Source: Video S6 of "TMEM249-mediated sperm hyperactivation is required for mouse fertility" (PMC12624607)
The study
The authors delete Tmem249 in mice with CRISPR/Cas9 and compare knockout (Tmem249-/-) with wild-type (Tmem249+/+) males, including their sperm. TMEM249 had been proposed as an extra component of CatSper, the calcium channel of the sperm flagellum.

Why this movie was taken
It belongs to a set (Videos S3-S6) of mouse sperm whose heads are tethered to the glass bottom of the dish, so that the flagellum can be watched beating in place. The set covers both genotypes after 10 and 90 min in capacitating conditions. The file's caption does not give genotype or time; from its place as the last of the set it is probably Tmem249-/- at 90 min, but this is unsure. Single panel, greyscale, with no fluorescent marker described; several sperm are in view. The paper says videos were captured at 200 frames per second; the playback rate of this file is not stated, and there is no printed clock or scale bar.

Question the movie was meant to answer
How does the flagellum of each tethered sperm move, and which parts of it bend during the beat?

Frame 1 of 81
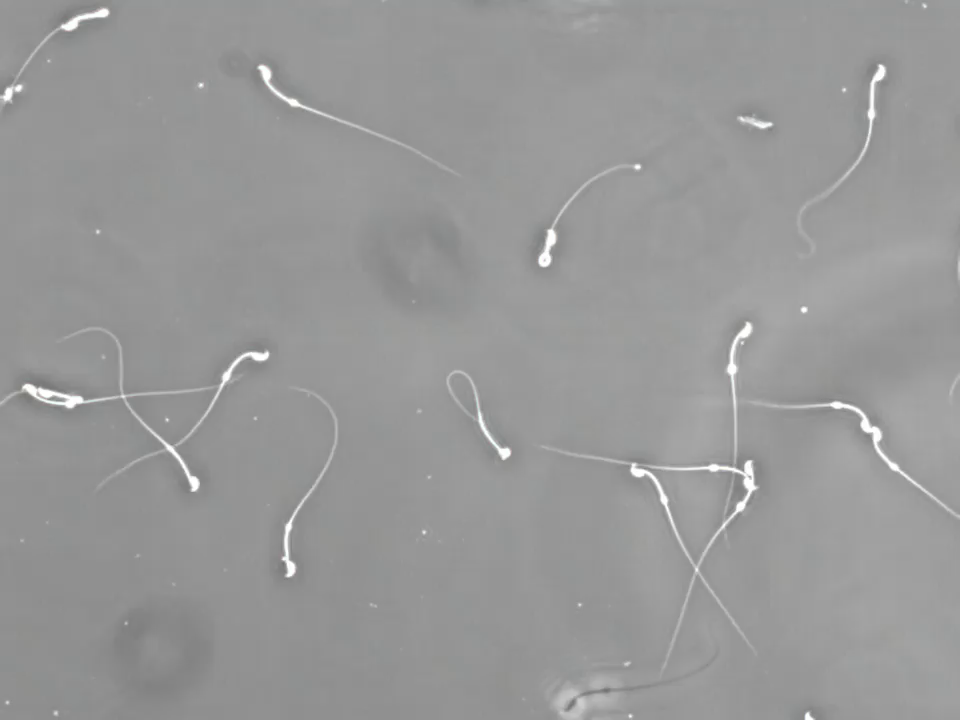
Most of these mouse sperm are held by their heads, so force that would normally drive swimming instead swings the flagellum in place; one blurred cell beside the cluster lies out of the focal plane and is probably untethered. Each cell has a hooked head, a thick midpiece wrapped in mitochondria, and a long, thinner principal piece tapering to the tip; many carry a bead near the midpiece–principal piece junction, probably a leftover cytoplasmic droplet. From other work, axonemal dyneins slide the microtubule doublets using ATP, and regulated sliding becomes bends that travel tipward. During capacitation, bicarbonate-stimulated cAMP signalling and alkalinisation reshape the beat, while calcium entering through CatSper, a principal-piece channel, supports the deep, asymmetric bends of hyperactivation. The experiment asks whether loss of TMEM249 compromises that response; in another knockout of this gene, sperm lacked CatSper and failed to hyperactivate (PMC10055175). This sample is probably knockout at 90 min, but that is uncertain.

The flagella hold very different shapes: some midpieces arch sharply beside the head and lead into a nearly straight principal piece, while other cells have straighter midpieces and curve strongly farther out, and one tail doubles back into a loop. The midpiece and principal piece can therefore each be curved in this population, but one instant cannot separate an active bend from a fixed curvature, or a beating cell from an immotile one. Several cells touch or overlap, which could constrain their movement.

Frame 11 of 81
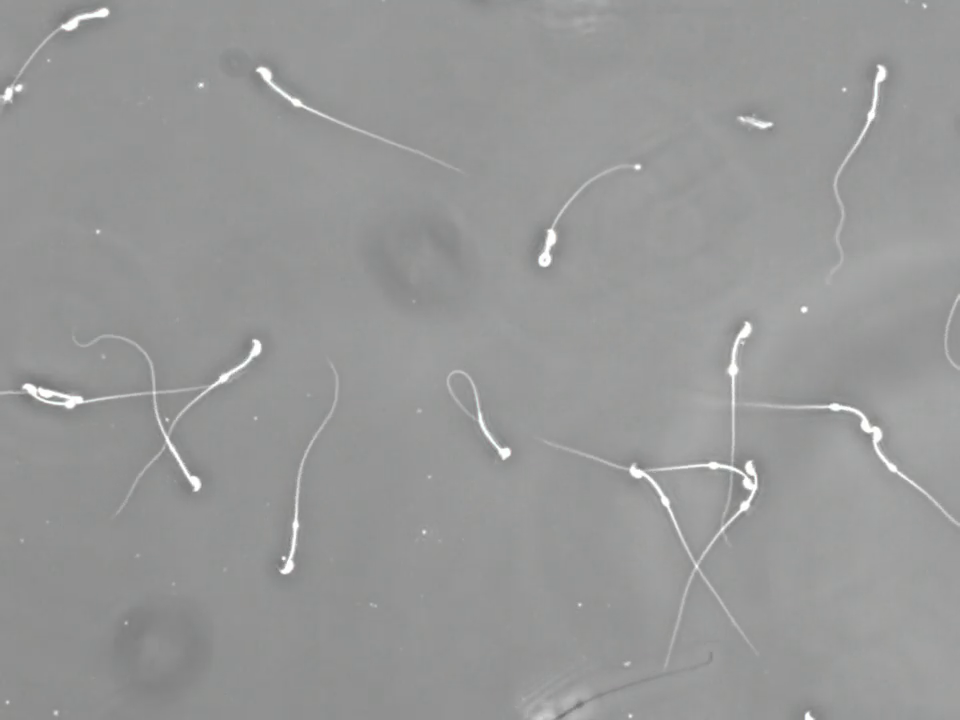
Dynein-driven sliding is powering a real beat in several of these sperm, which resolves the earlier doubt about active and fixed bends. In the lone cell beside the crossing pair, a broad principal-piece bend shifts toward the tip and a reverse bend replaces it, as expected of alternating activity on opposite sides of the axoneme. The upright cell near the opposite edge of the field arches its midpiece sharply twice, straightening it in between and again at the end, while its principal piece goes from one deep bend to several shallow ones.

The midpiece is therefore not rigid in these cells. In the lower cell of the crossing pair it arches sharply beside the head, then straightens as the head pivots on its tether; its partner's midpiece straightens later.

The looped cell and the short arched one hardly change, so they are probably immotile or stuck. The clustered cells move only slightly, perhaps because contact restrains them. The blurred cell beside them beats while its head slides out of view, so it is swimming free. Working motors alone do not show hyperactivation: from other work, CatSper-deficient sperm still beat but fail to hyperactivate.

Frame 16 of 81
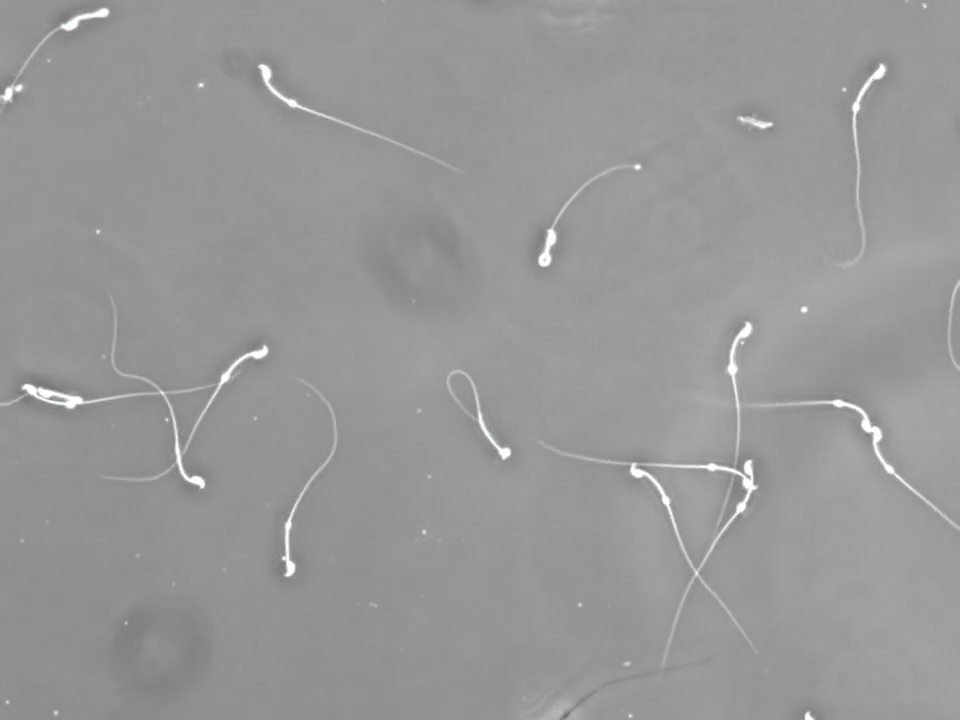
Dynein activity is bending the whole flagellum in the beating sperm, midpiece included. The lower cell of the crossing pair curves its midpiece, straightens it, then arches it sharply toward the same side beside the head, while its principal piece forms opposing bends. Its partner also arches the midpiece, with the main principal-piece bend farther toward the tip. In the lone cell, the midpiece tilts and the tail goes from several short bends to one deep one. From other work, sperm lacking CatSperζ have a rigid proximal flagellum (PMC5362262); these four free-beating cells, counting the upright one, do not look rigid there, though genotype and beat symmetry remain unsettled.

Some frames here repeat the one before, and the real steps differ too much for 5 ms, so beats are probably undersampled and bends must be matched between frames with care.

The cell above the crossing pair differs: its midpiece bows slightly more while its principal piece stays straight, perhaps from weak distal sliding or stiffness. The looped and short arched cells remain still.

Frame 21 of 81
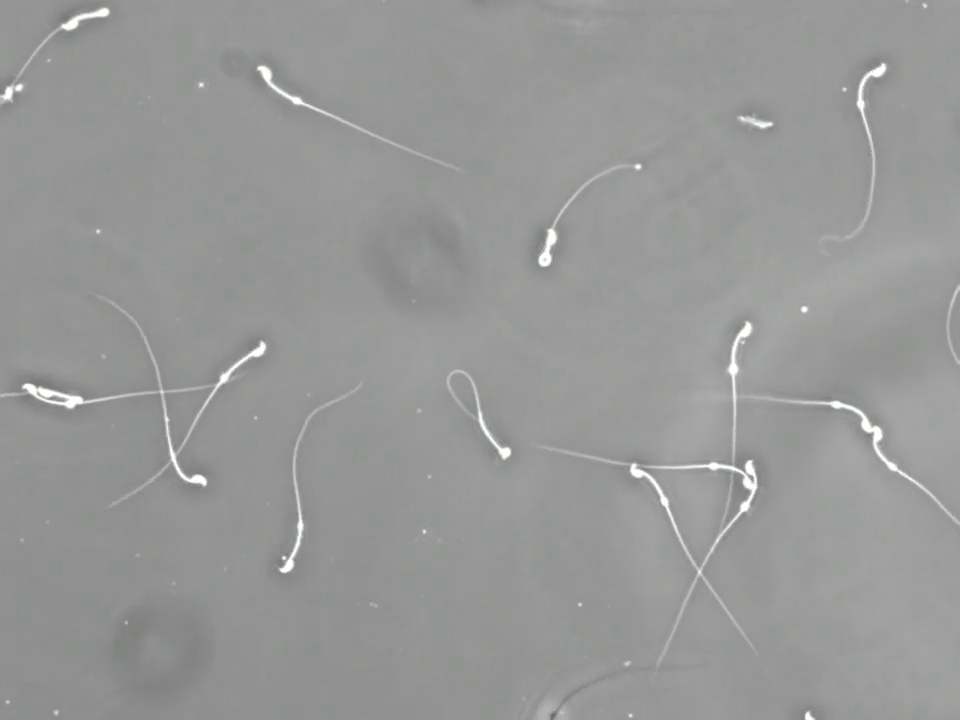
Dynein activity is switching sides in the upright cell's axoneme, and the bending includes its midpiece. The midpiece goes from nearly straight to sharply arched beside the head, partly straightens, then arches again toward the same side, while the principal piece bows to alternate sides. The arch curves away from the side of the head's hook, an anti-hook bend, so the proximal beat looks asymmetric; reversals between neighbouring frames fit undersampling, so neither beat rate nor hyperactivation can be judged from it.

The lone cell now reverses its main principal-piece bend as its midpiece curves the other way. In the crossing pair, the lower cell straightens and re-arches its midpiece, whereas its partner's midpiece and distal tail straighten.

The isolated cell above the pair and several clustered cells share a midpiece arched anti-hook, where the hook can be seen, and a nearly straight principal piece that shifts only slightly. Contact alone cannot explain this posture. It resembles capacitated CatSperζ-null sperm, which stay bent anti-hook and beat only near the tip (PMC5362262), so weak CatSper signalling is possible; low ATP, weak dynein regulation or sticking to the glass would also fit.

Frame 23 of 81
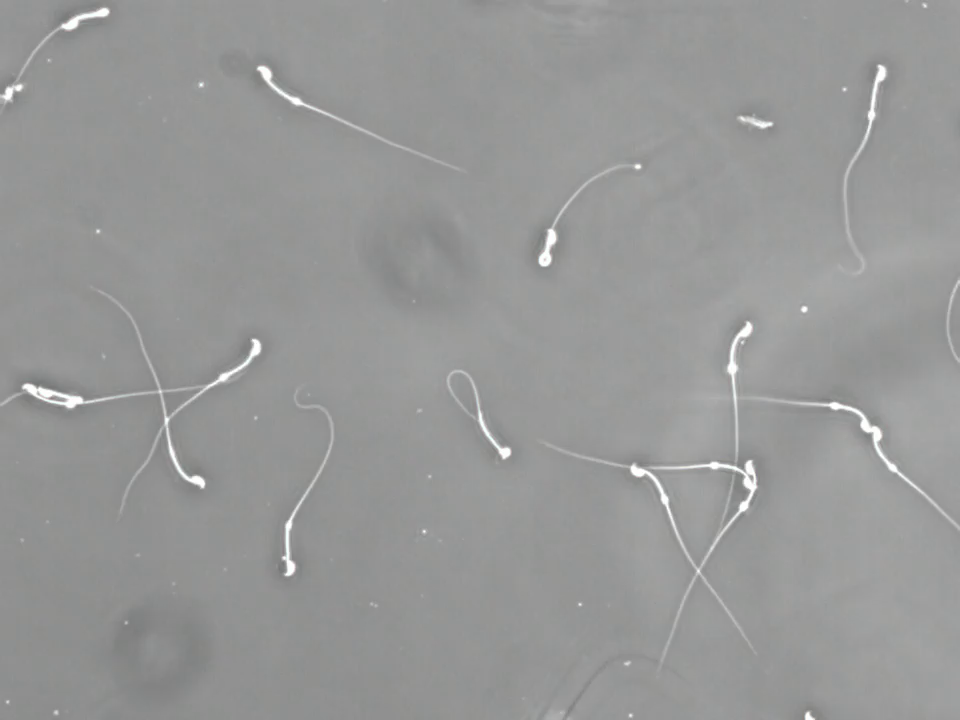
Dynein activity has reversed the main bend in two beating sperm while their midpieces relax. In both the upright cell and the lone cell, the midpiece goes from curved to nearly straight, and the principal piece bows to the opposite side, ending in a tight hook at the tip. The midpiece is therefore straightening as part of the beat cycle, which again argues against a rigid proximal flagellum. The sharp distal hook probably reflects lower stiffness there, since the outer dense fibres and fibrous sheath are known to taper toward the tip.

In the crossing pair, the upper cell does the reverse: its midpiece curves as its head pivots, and its tail takes on an S shape. The lower cell keeps its arched midpiece, slightly opened. Each axoneme thus appears to oscillate in its own phase.

The isolated arched cell and the looped cell hold their shapes, and the clustered tails shift only slightly, so weak or absent motor output, or adhesion, remains possible.

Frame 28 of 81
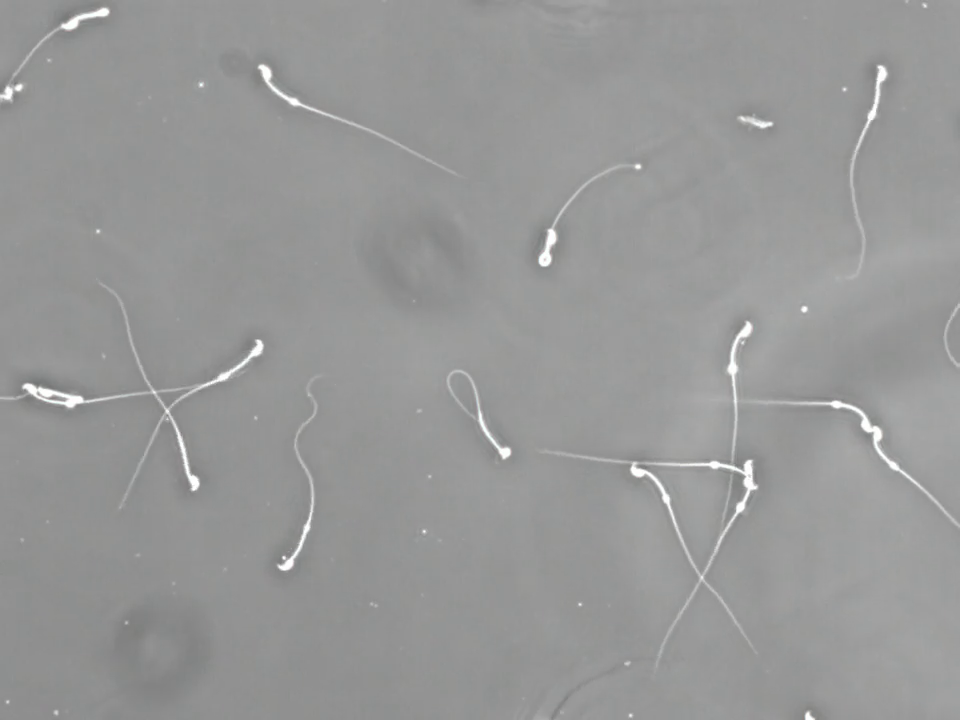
Dynein-driven bending is passing along the lone cell's flagellum in a readable sequence. A principal-piece bend moves toward the tip as an opposite bend forms behind it; the midpiece then curves, and by the end several alternating bends share the tail. This ordered series makes tipward propagation more secure for this cell, although skipped and repeated frames still hide its beat rate.

The midpieces follow different patterns. In the crossing pair, the lower cell keeps its midpiece arched through most of the interval, then straightens it abruptly as the head pivots; one-sided sliding may persist before switching off. Its partner's midpiece bends first one way, then the other. The upright cell arches its midpiece only briefly, then straightens it. Proximal flexibility is clear, but this interval alone cannot establish hyperactivation.

The isolated arched cell gains only a shallow principal-piece bow, so it may be weakly motile; the looped cell remains unchanged.

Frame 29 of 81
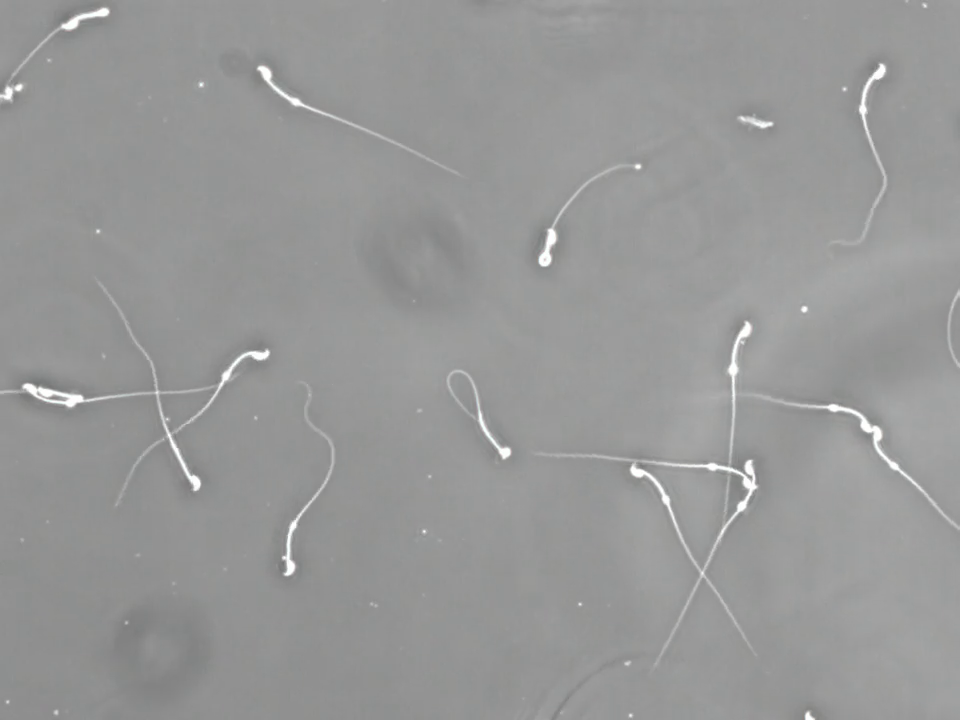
Dynein-driven bends continue to run tipward in the lone cell. Its two established principal-piece bends move outward and the nearer one deepens, while a new opposite bend forms near the midpiece–principal piece junction as the midpiece straightens and swings to its other side, rotating the tethered head. This supports proximal initiation followed by propagation. The shift in one step is still large for 5 ms of mouse sperm beating, so the file has probably dropped frames.

The upper cell of the crossing pair arches its midpiece sharply beside the head and its tail takes an S shape, while the lower cell keeps its midpiece straight and kinks farther out. The upright cell re-arches its midpiece as its main principal-piece bend reverses. Proximal flexibility is therefore confirmed, but hyperactivation is not.

The isolated arched cell loses its shallow bow without moving its midpiece much, and one clustered tail curves slightly distally, suggesting weak distal activity rather than complete immotility. The looped cell is unchanged.

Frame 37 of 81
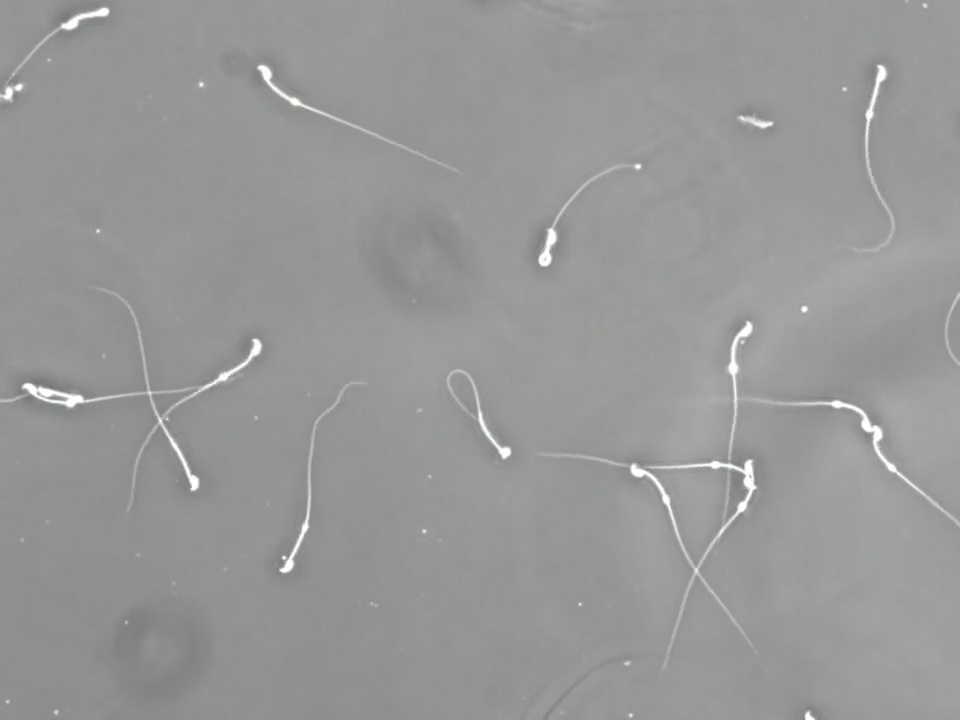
Dyneins are driving a strongly one-sided beat in the lower cell of the crossing pair. Its midpiece arches sharply beside the head, swinging the tethered head round, and relaxes to nearly straight; it later arches again toward the same side and ends straight, without a clear opposite bend. One set of doublets probably dominates sliding near the head. The arch is anti-hook, curving away from the side of the head's hook. From other work, anti-hook bending predominates in CatSperζ-null sperm, while pro-hook bending goes with intact CatSper signalling (PMC5362262). The asymmetry is therefore not evidence of CatSper-driven hyperactivation, and the principal-piece bends stay moderate.

Its partner is less one-sided: the midpiece arches, straightens, arches again, then curves slightly the other way as a new principal-piece bend appears. The lone cell's midpiece swings to both sides, and its distal tail hooks first one way, then the other, so proximal asymmetry differs between cells. Its bends cannot be followed continuously here, so this interval adds little support for tipward propagation. The upright cell also relaxes its midpiece.

The isolated arched and looped cells hold their shapes; clustered cells make only small distal shifts, consistent with weak motility or restraint.

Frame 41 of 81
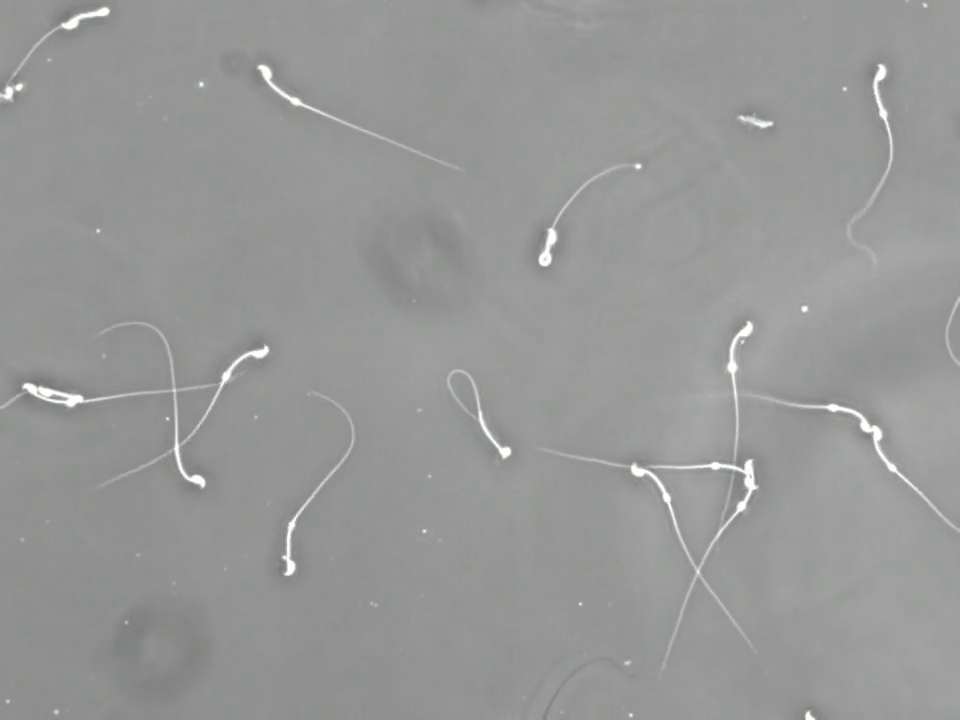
Dynein-driven bends arise near the head and run tipward in the lower cell of the crossing pair. Its midpiece first bows toward the side of the head's hook; that bend then appears in the proximal principal piece and moves outward and deepens, while the midpiece arches anti-hook, pivots the head and stays arched. Unlike in the preceding stretch, sliding clearly switches sides here, although the anti-hook side stays active longer. The lone cell repeats this order more slowly, with a broad bend spreading along its principal piece after its midpiece reverses.

The upper partner straightens its midpiece, then arches it to varying degrees on one side. The upright cell's midpiece swings both ways, nearly regaining its shape after two frames; such fast cycling at 5 ms per frame would be implausible, again suggesting dropped frames.

A deep bend and a held midpiece arch resemble hyperactivation, but the arch is on the anti-hook side, not the pro-hook side linked to CatSper calcium entry, and one sequence cannot establish it. The isolated arched and looped cells remain still, and clustered tails shift slightly.

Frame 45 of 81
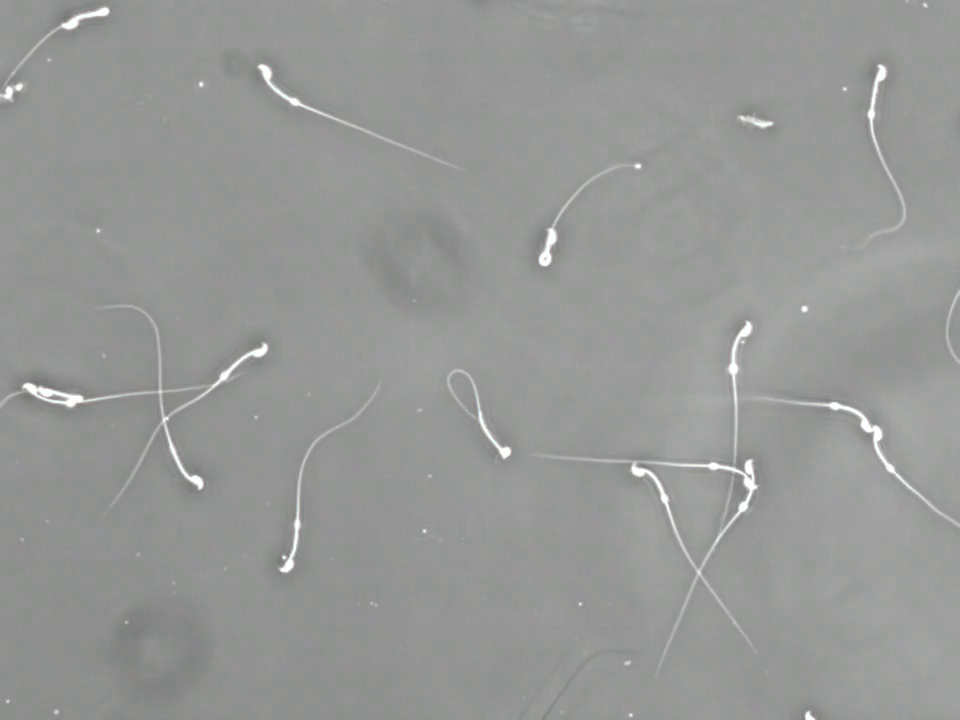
Dynein-driven bending is cycling at different rates in these sperm. In the lone cell a deep principal-piece bend runs out and shrinks to a small hook at the tip; only then does the midpiece swing to its other side, pivoting the head, as a reverse bend appears beyond it. That again fits proximal initiation and tipward travel.

The upright cell throws its midpiece to alternate sides from one frame to the next, with the principal piece reversing too, and nearly regains its shape after two. At 5 ms steps this would be about 100 Hz, far above known mouse sperm rates, so only relative rates are useful: this cell probably cycles faster than the lone one.

Both crossing-pair midpieces relax from an arch. The lower cell keeps its distal bend, while the upper forms a new bend in its principal piece.

In the cluster, small distal bends come and go beyond nearly fixed midpieces, so some axonemes there retain motor activity. The isolated arched and looped cells stay still. Hyperactivation remains unproven.

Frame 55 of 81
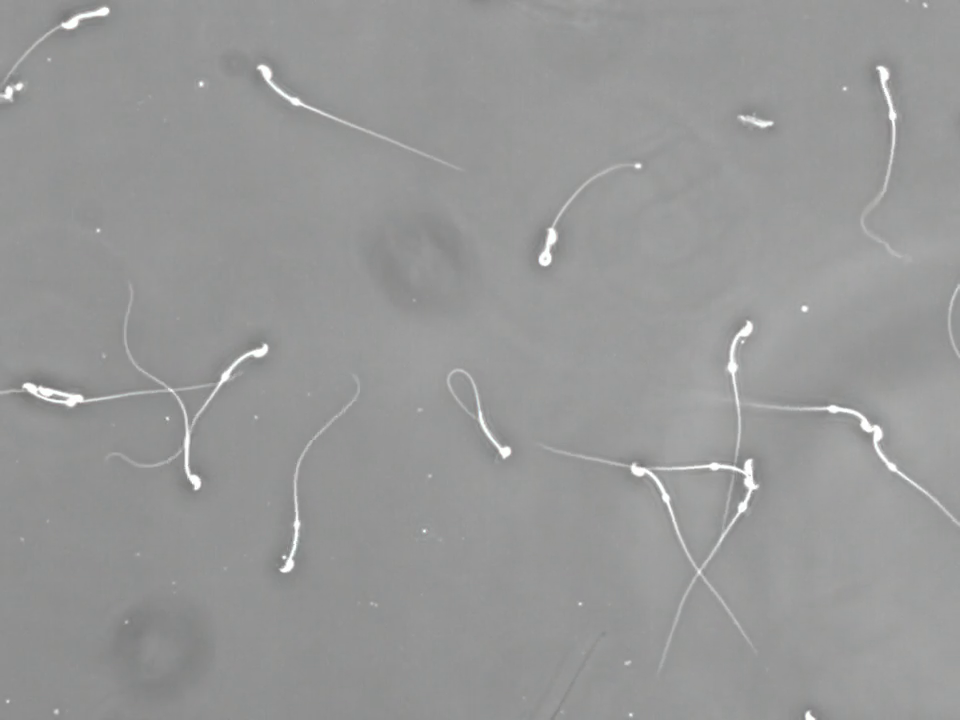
Dynein activity in the lower cell of the crossing pair seems to pause on one side before switching. Its midpiece keeps the same moderate anti-hook curve through most of the interval while the deep distal bend opens and nearly runs off the tip; then the midpiece straightens, the head pivots and opposing bends fill the principal piece. About half the frames in the hold repeat the one before, so it is shorter than it looks, but the lone cell swings its midpiece from side to side across the distinct images, so the hold is real; skipped frames could still hide brief beats. Prolonged one-sided sliding could reflect calcium-dependent asymmetry, but low ATP or delayed dynein switching would also fit.

The upper partner beats shallowly at first, then arches its midpiece and throws a deep bend into its principal piece, so amplitude varies within one cell. The upright cell ends with its midpiece and principal-piece bends reversed.

One clustered tail gains a distal curve beyond an almost fixed midpiece. The isolated arched and looped cells remain still.

